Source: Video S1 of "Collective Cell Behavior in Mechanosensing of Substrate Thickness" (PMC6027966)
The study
The authors grow human osteosarcoma cells (MG63 line) on soft polyacrylamide hydrogels of different thickness, coated with fibronectin and attached to rigid glass, and test whether single cells and cell colonies respond to the thickness of the gel.

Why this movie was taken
It is the basic time-lapse comparison of colonies on the two gel thicknesses. Both gels have the same nominal elastic modulus (1 kPa). Left panel, "Thin": gel about 20 µm thick. Right panel, "Thick": gel about 200 µm thick. Cells were seeded sparsely (300 cells per square cm) so that colonies would form from single cells; no drug is mentioned. Imaging is phase contrast (10× objective) with no fluorescent marker visible in the frames supplied. The printed clock runs from 0 h, which is 2 days after plating, to 94 h; the methods give one image every 18 min. Scale bar 100 µm.

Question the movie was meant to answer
How do the shape, area and cell arrangement of a colony change over about four days on each gel, and does gel thickness make a difference?

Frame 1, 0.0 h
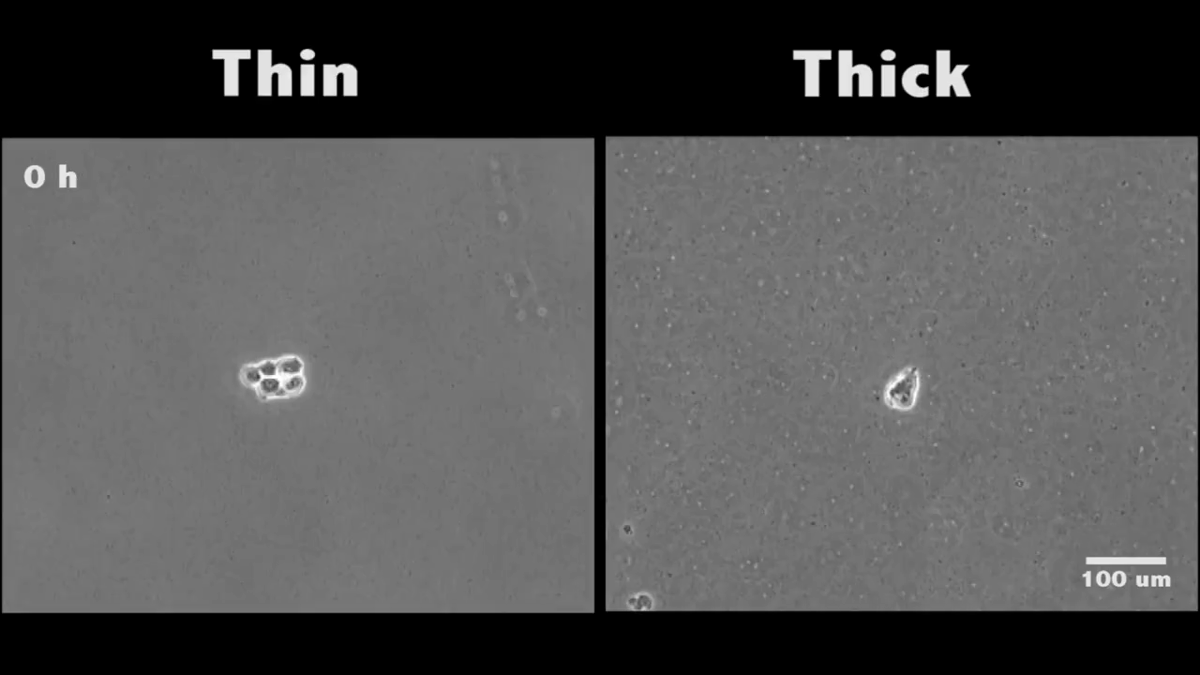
MG63 osteosarcoma cells grip the fibronectin on these gels through integrins and pull on it with actomyosin, and how far the gel yields feeds back on adhesion, spreading and migration. A soft layer bonded to glass yields less when it is thin, because the rigid base resists its sideways deformation, and in other work colonies pulling together are thought to feel deeper into a gel than single cells do (PMC11444768). A lone compact cell may therefore sense glass 20 µm below only weakly, whereas a colony might sense it well; at 200 µm the glass should be out of reach for small groups. With the same nominal 1 kPa modulus in both gels, the experiment asks whether a growing colony responds to that depth.

Two days after plating, both groups are small and compact. On the thin gel about five cells adhere in a cluster roughly 80 µm across, probably descended from one founder, though cells could also have met by migration. On the thick gel the central group is about 50 µm long and holds perhaps one to three cells that I cannot separate. The strong phase halos around both indicate tall, poorly spread cells with no broad lamellipodia, as is typical on soft substrates. The thin-gel colony starts with more cells, so later area differences cannot be credited to thickness alone.

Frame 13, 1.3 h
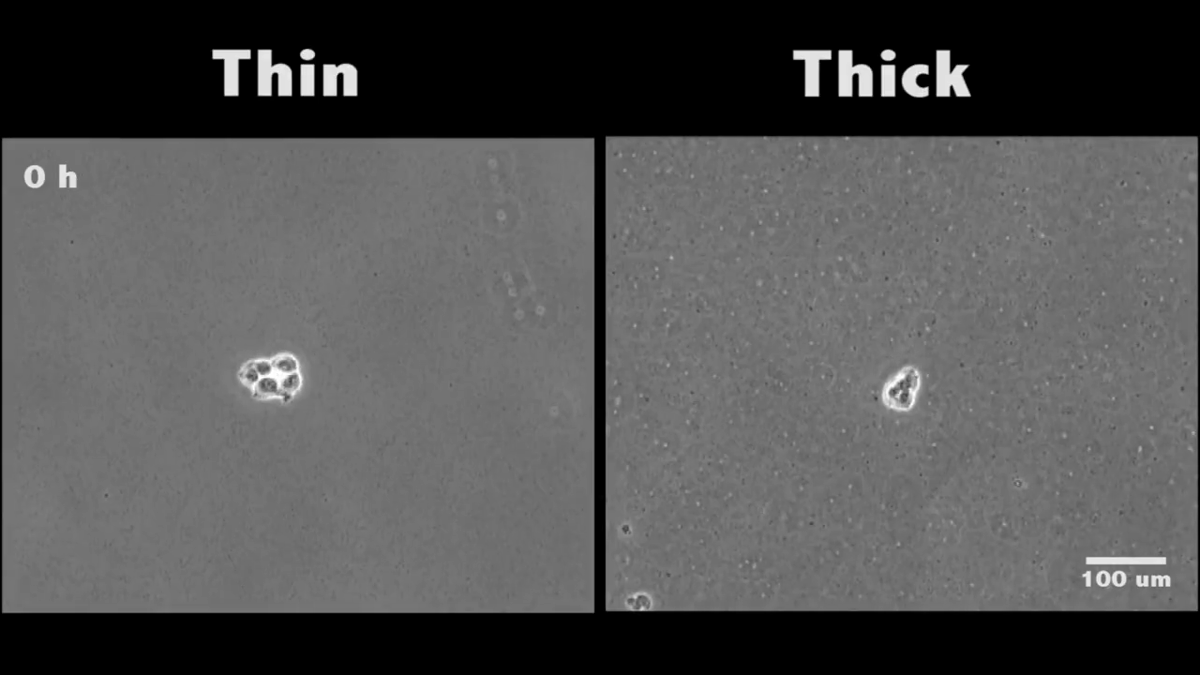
The thin-gel cells stay joined while individual members change shape, so the colony is mechanically active without growing or migrating. The two cells on one side first bulge outward with a notch between them, then draw back into a smoother shared outline, and by the end a small dark projection pokes from the lower margin. Shifting cortical tension and brief protrusions, opposed by cell–cell adhesion, probably drive this. About five cells remain, no division is visible, and the colony is still about 80 µm across. The printed clock still reads 0 h, so I would not calculate rates.

On the thick gel, the group pulls in its pointed, notched end and becomes a smoother oval of nearly the same size. Two or three dark bodies now look more distinct, favouring several cells over one, though they could be nuclei in one cell. Neither group spreads or sends out a lasting lamellipodium, so no effect of thickness is visible yet.

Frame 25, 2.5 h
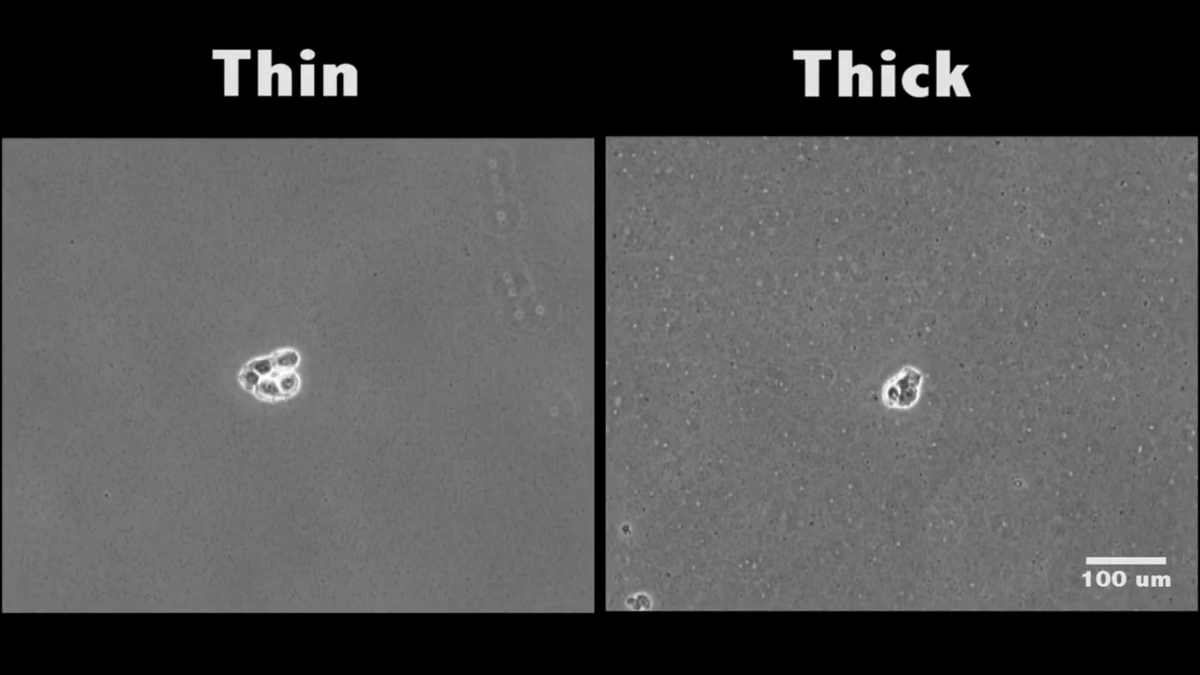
The thin-gel cells are still adjusting their contacts and edges rather than advancing over the gel. The dark projection on the lower margin persists briefly, then is gone by about 1.9 h, leaving a smooth edge. If it was a protrusion, it probably failed to build adhesions firm enough to hold. On soft gels in other work, adhesions often turn over before they mature, though a bleb or attached debris could look similar here. The cell at the upper corner then lengthens and juts outward, reopening the notch with its lower neighbour while staying joined to the cluster. The smooth shared outline was therefore temporary, which fits a shifting balance between cortical tension, adhesion to the gel and cell–cell adhesion.

About five cells remain, with no division visible and little change in overall span. On the thick gel, the dark bodies shift within a nearly constant outline, so I still cannot count cells. Neither group spreads, and thickness has no visible effect yet.

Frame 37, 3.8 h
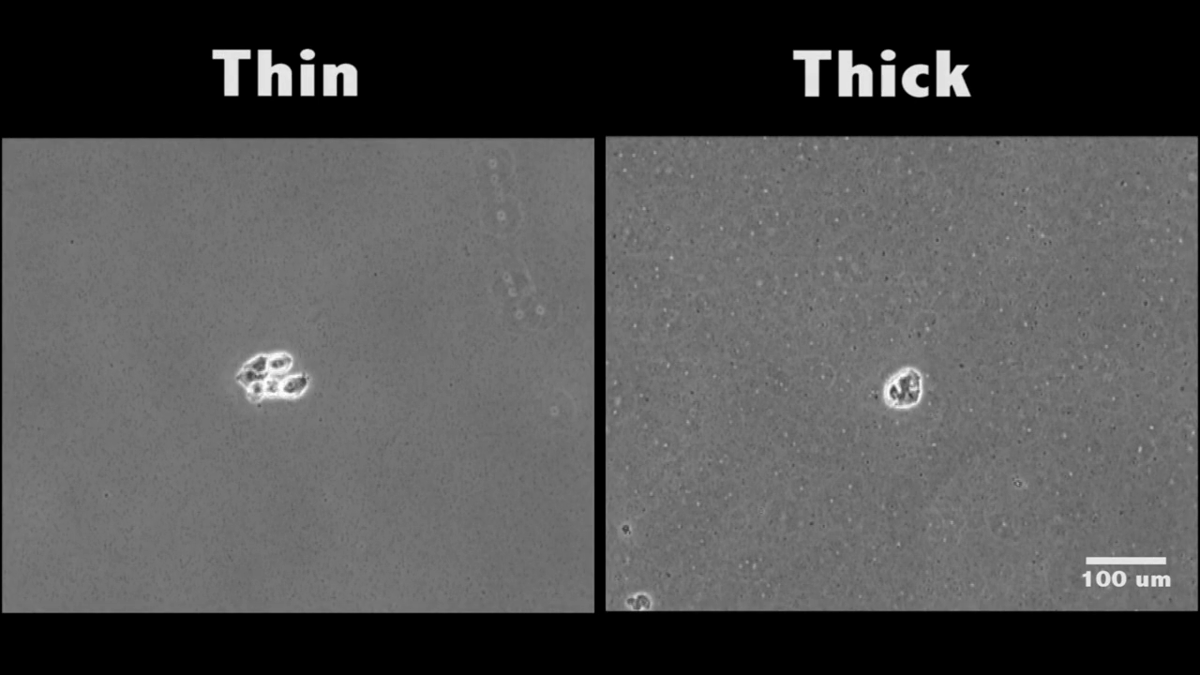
A thin-gel cell probably divides while its neighbours pull apart, so the colony loosens and gains a cell. The inner cell of the lower row rounds up with a bright rim at about 3.2 h. By 3.4–3.6 h it is stretched along the row with a dark mass toward each end, as expected when separating chromosomes and cytokinesis follow mitotic rounding, and by 3.8 h two small bodies occupy its place. That makes about six cells. The shape sequence is clear, although chromosomes are not labelled.

The outer cell of the lower row has already moved away from the cluster by about 2.8 h. It lengthens and is pointed by 3.8 h, which suggests polarised protrusion and traction, but it has not detached or formed a broad lamellipodium. The notch beside the upper cell deepens into a cleft between two joined files, and the colony stretches from about 80 to 90 µm. The outer cell's pull and the dividing cell's withdrawal from its neighbours could both open it.

The thick-gel group becomes rounder at nearly constant size, consistent with cortical tension and cell cohesion outweighing spreading. Because the groups differ in cell number, this contrast does not yet show an effect of thickness.

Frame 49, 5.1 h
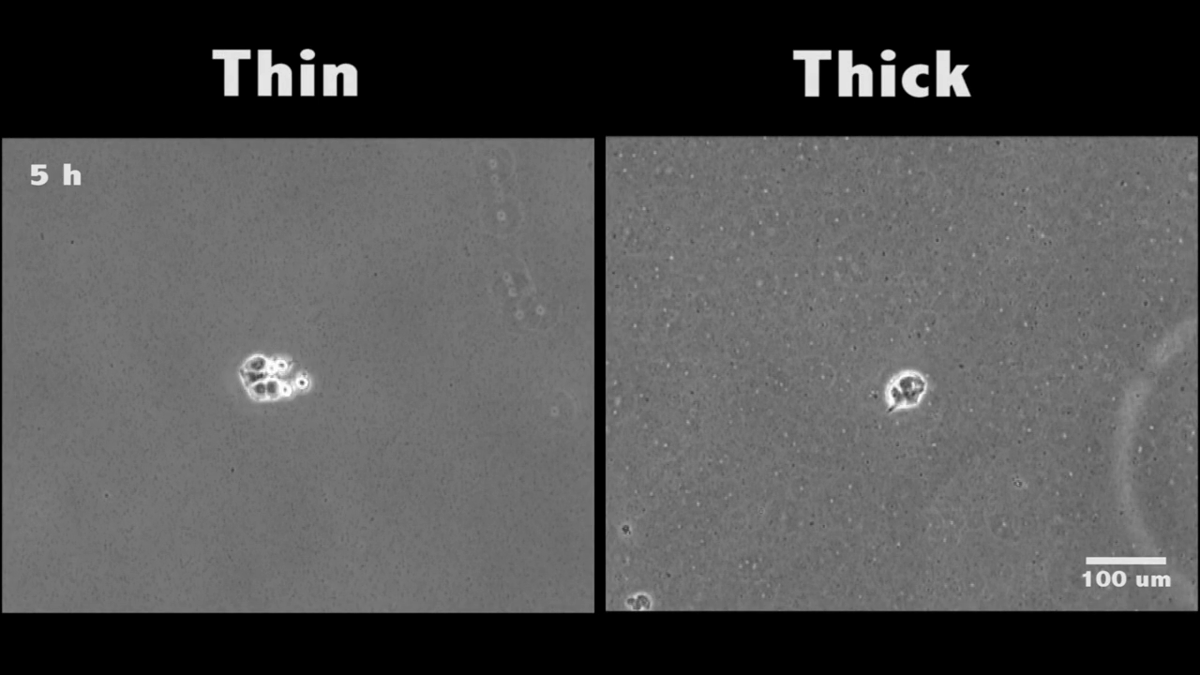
Two more thin-gel cells have probably divided, so the colony is growing by proliferation rather than by spreading. The outer lower cell, pointed at 3.8 h, shortens and by about 4.4 h is a round, bright-edged cell with a dark central bar, as expected of condensed chromosomes at metaphase. Its upper neighbour rounds at the same time. By 5.1 h each place holds a pair of small, bright round bodies, probably daughters that have not yet reattached. Blebbing or dying cells could look similar, so respreading would be the test. Three divisions within about two hours suggest closely related cells.

The inner lower pair born near 3.4 h flattens side by side from 4.0 h, so the colony now probably holds eight cells. The outer cell's elongation thus preceded mitotic rounding rather than sustained migration. The colony still spans about 90 µm.

The thick-gel group extends a short, thin process from about 4.7 h but barely changes size. Thickness effects remain unresolved.

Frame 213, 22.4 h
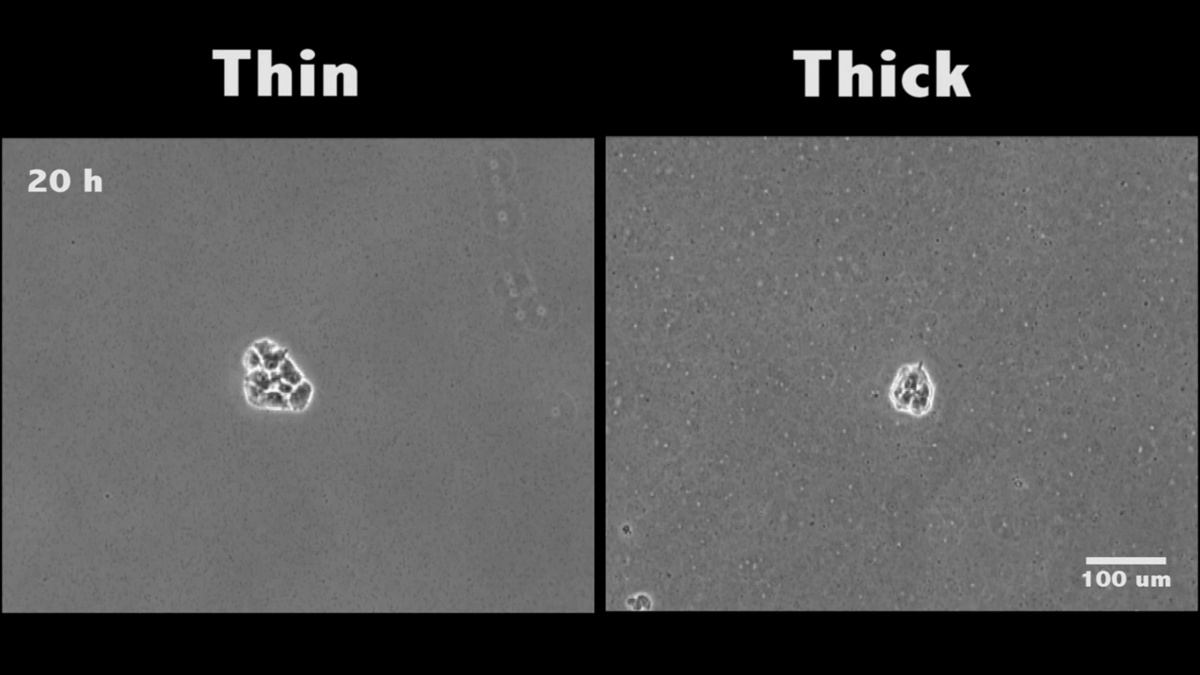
The probable daughters on the thin gel reattach and spread between about 5.3 and 6.4 h, which supports division over death: eight flat, dark cells lie in one cohesive group by then, and the colony gains area as they flatten. Over the next hours the cells exchange places and the outline turns and bulges without losing a member, so contacts yield without breaking. Around 21.5–22.2 h two more divide. A tip cell rounds with a dark bar and is replaced by two bodies, and one central cell becomes two small ones, making about ten. By 22.4 h the colony covers roughly half again its area at 5 h in much the same place, so it has grown by adding and flattening cells rather than by migrating.

The thick-gel group is restless too. Thin processes about 15–20 µm long extend on two sides by 6.4 h, one thickens into a knob near 8 h, and both are withdrawn by about 10 h. Three, then four, distinct cells are visible at 10–12 h, so it is a multicellular group and probably proliferating. Near 14 h these cells splay outward around a central cleft and the group's area rises by about half, but it gives back part of this and rounds up by 19.5 h, ending about 60 × 70 µm. Its cells can spread briefly, but cohesion and cortical tension win, perhaps because their grip on the yielding gel is weak.

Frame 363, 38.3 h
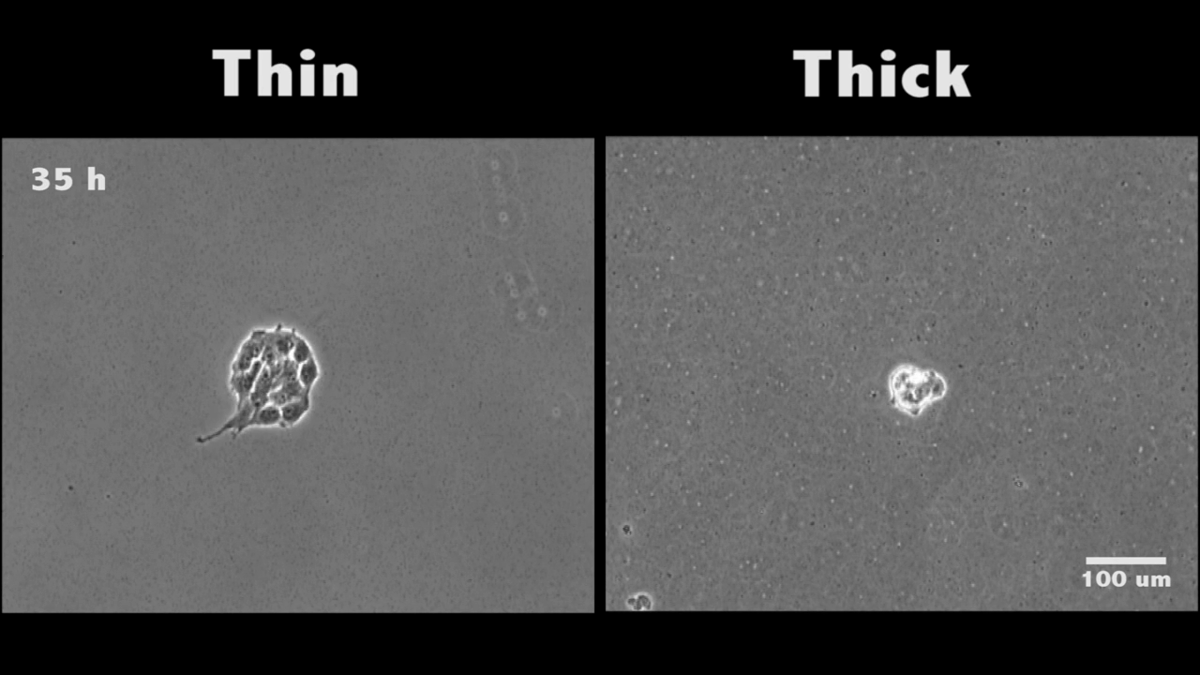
The thin-gel colony goes through a run of divisions and then begins to flatten, with one edge cell holding a lasting protrusion. From about 27 to 34 h at least five cells round up and are replaced by pairs of smaller cells that respread, on several sides of the margin and with some overlap in time. Such loose synchrony fits a recently founded clone. Roughly 16–18 cells now form a sheet of about 120 × 135 µm. Area has nearly doubled since 22.4 h, but so has cell number, so area per cell has barely changed, although the bright halo around the colony thins after about 33 h.

A thin process appears at the colony edge between 33.0 and 33.7 h, already about 45 µm long. It then persists for hours, reaching about 60–70 µm as its base broadens into a wedge. Unlike the earlier fleeting projections, it probably holds adhesions that bear traction, while cell–cell contacts restrain its owner.

The thick-gel group keeps sending out short spikes, bulges one cell near 28.6 h and reabsorbs it, then rounds up with a stronger halo. A rounded lobe pushes out from about 35.8 h, is longest near 37 h and is partly drawn back by 38.3 h, perhaps a cell displaced by crowding or weakly attached. This is the first clear divergence, in the direction expected if the thin-gel colony feels the glass, but its greater size remains a confounder.

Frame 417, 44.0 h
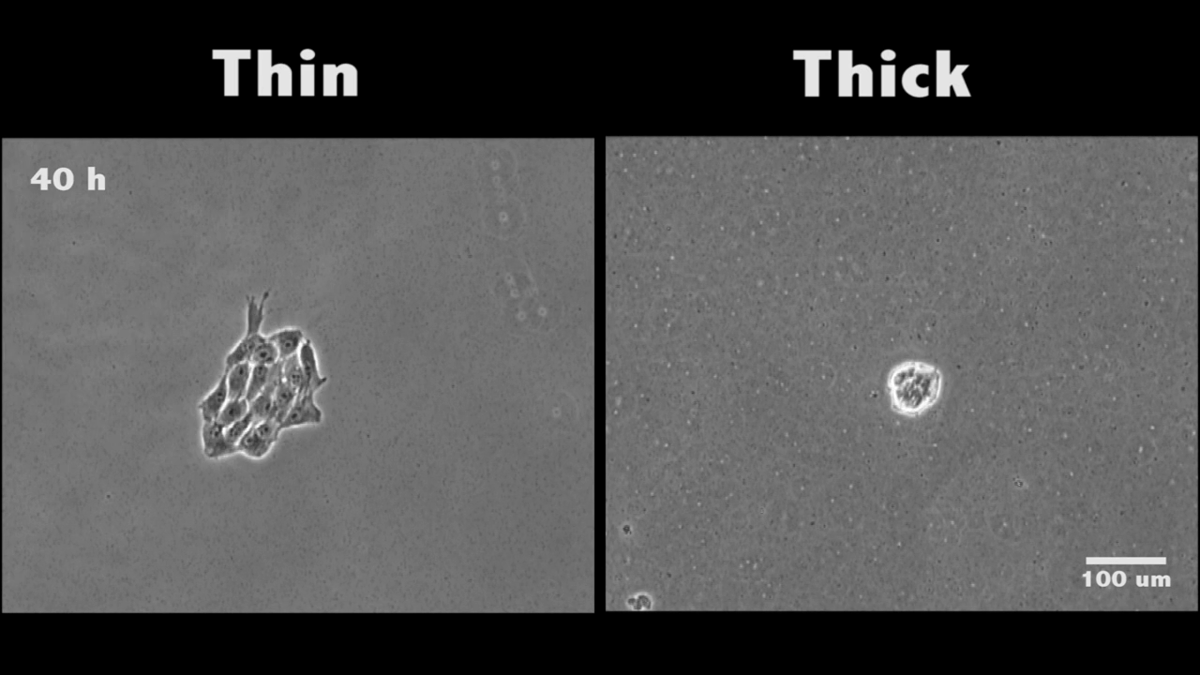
The thin-gel colony now converts protrusions into movement: its edge cells pull themselves outward while staying joined to their neighbours. A second process appears beside the long one at 39.3 h. Both then shorten as cell bodies fill the space behind them, and by 41.2 h a nucleated cell occupies the tip, with followers lined up behind it. This supports the earlier idea that the process held traction-bearing adhesions, although contacts did not keep its owner in place.

By 42.1 h that end is blunt. A new forked process emerges at the opposite margin and reaches about 50 µm by 44.0 h, so leadership is temporary and the colony has no fixed direction. Area rises by about 60% in under six hours while the count reaches only about 17–20 cells, so each cell now covers clearly more gel. Clearer nuclei and angular margins fit this: the cells are flattening, beyond what proliferation alone would add.

The thick-gel group reabsorbs its lobe and rounds up at about 70 µm, as expected if cohesion and cortical tension outweigh adhesion. The divergence strengthens, but colony size remains a confounder.

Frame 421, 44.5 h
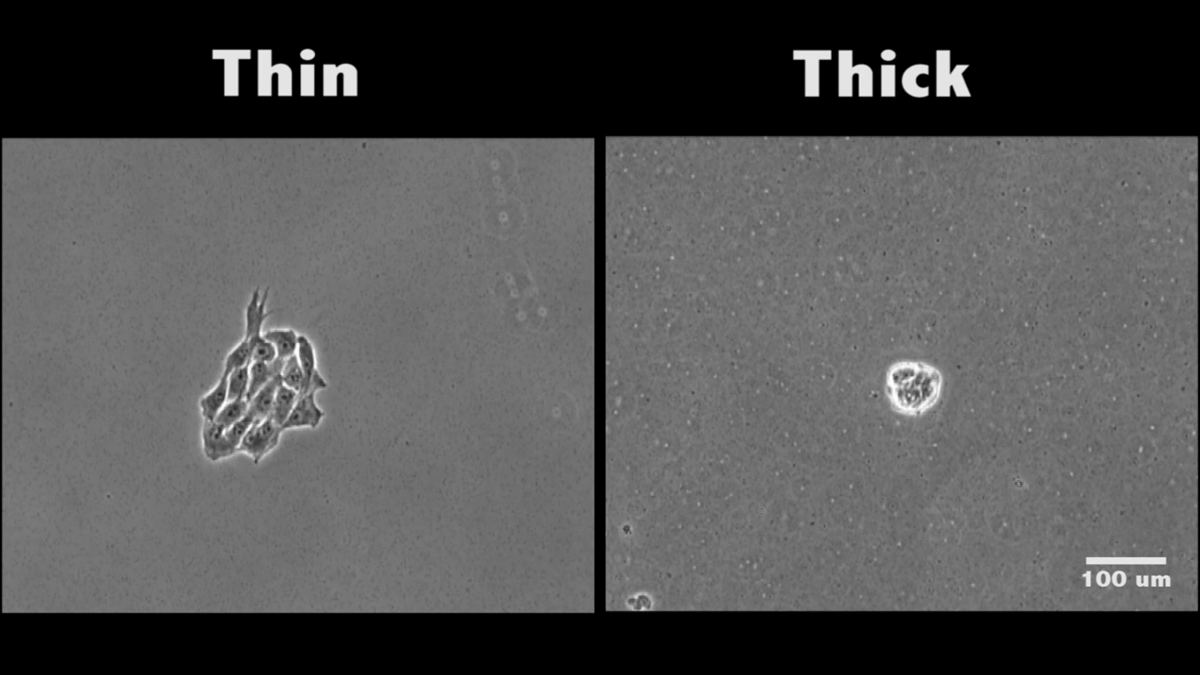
The thin-gel colony's newest process is being reinforced rather than withdrawn, probably because its tips have found enough grip on the fibronectin for cytoplasm to flow in behind them. It keeps its fork and its reach of about 50 µm, but the shaft thickens and a hair-fine filament appears at its side. The filament could be a new filopodium or a retraction fibre left as the edge shifts.

Other margin cells are also probing: one at the opposite end puts out a short point, while a side cell's thin spike becomes a broader wedge. Such simultaneous activity in several directions would largely cancel as net pull, which fits a colony that spreads without migrating. The cells stay joined, with no clear division and little change in area.

The thick-gel group holds its rounded outline at about 70 µm while its dark bodies shift inside, so its cells are probably rearranging within a cohesive mound without gaining ground on the gel.

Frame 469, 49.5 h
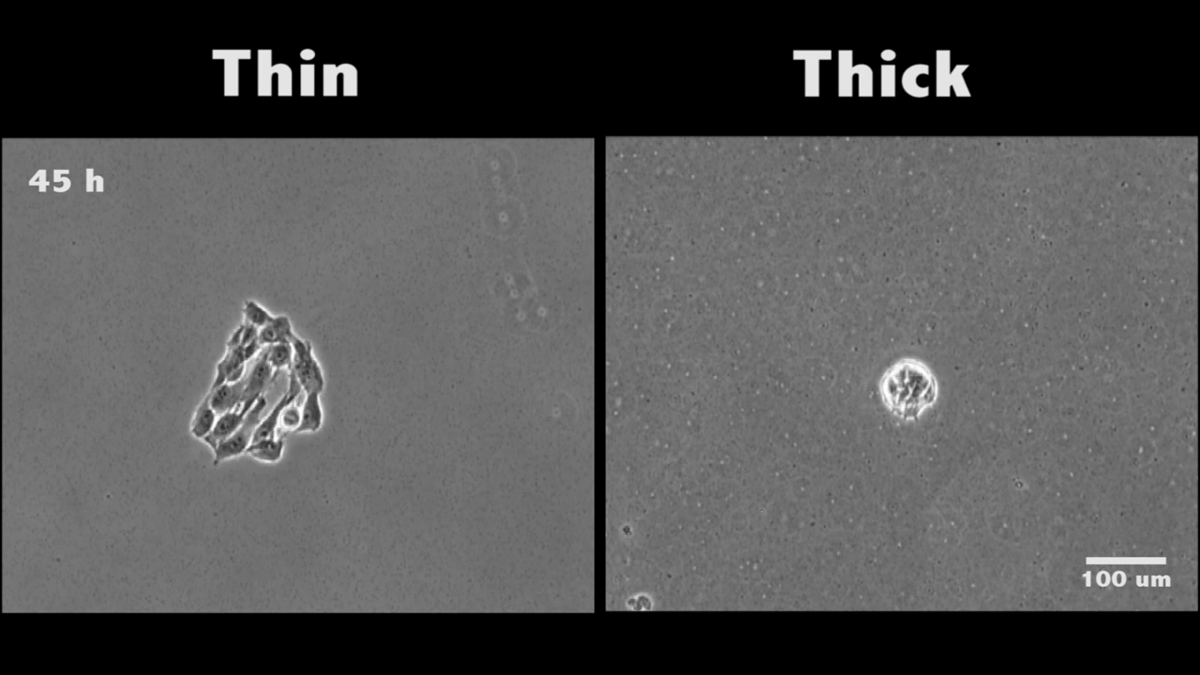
The thin-gel colony again turns a protrusion into a cell's new position, then divides there. The forked process broadens into a column by 45.3 h, and a nucleated cell occupies its tip by 46.2 h, which supports the idea that its adhesions bore traction. By 47.0 h that cell is round and bright with a dark central bar, probably a metaphase plate. Smaller flattened cells fill the tip by 47.8 h, so it has probably divided, and the end is now a blunt wedge.

Behind it, cells lengthen along a shared oblique axis, perhaps aligned by tension through their contacts. By 49.5 h bright clefts widen between them and another cell rounds inside the colony, with a dark central bar that suggests it is already near metaphase. Its retraction could open nearby clefts, but more distant ones suggest wider loosening of contacts; the sheet still holds together.

The thick-gel group pushes out two rounded lobes at 45.3–46.2 h and reabsorbs them by 47.8 h, returning to a mound about 75 µm across. This recurrence favours cohesion overcoming weak grip on the gel. The printed clock holds at 45 h, so timings are approximate.

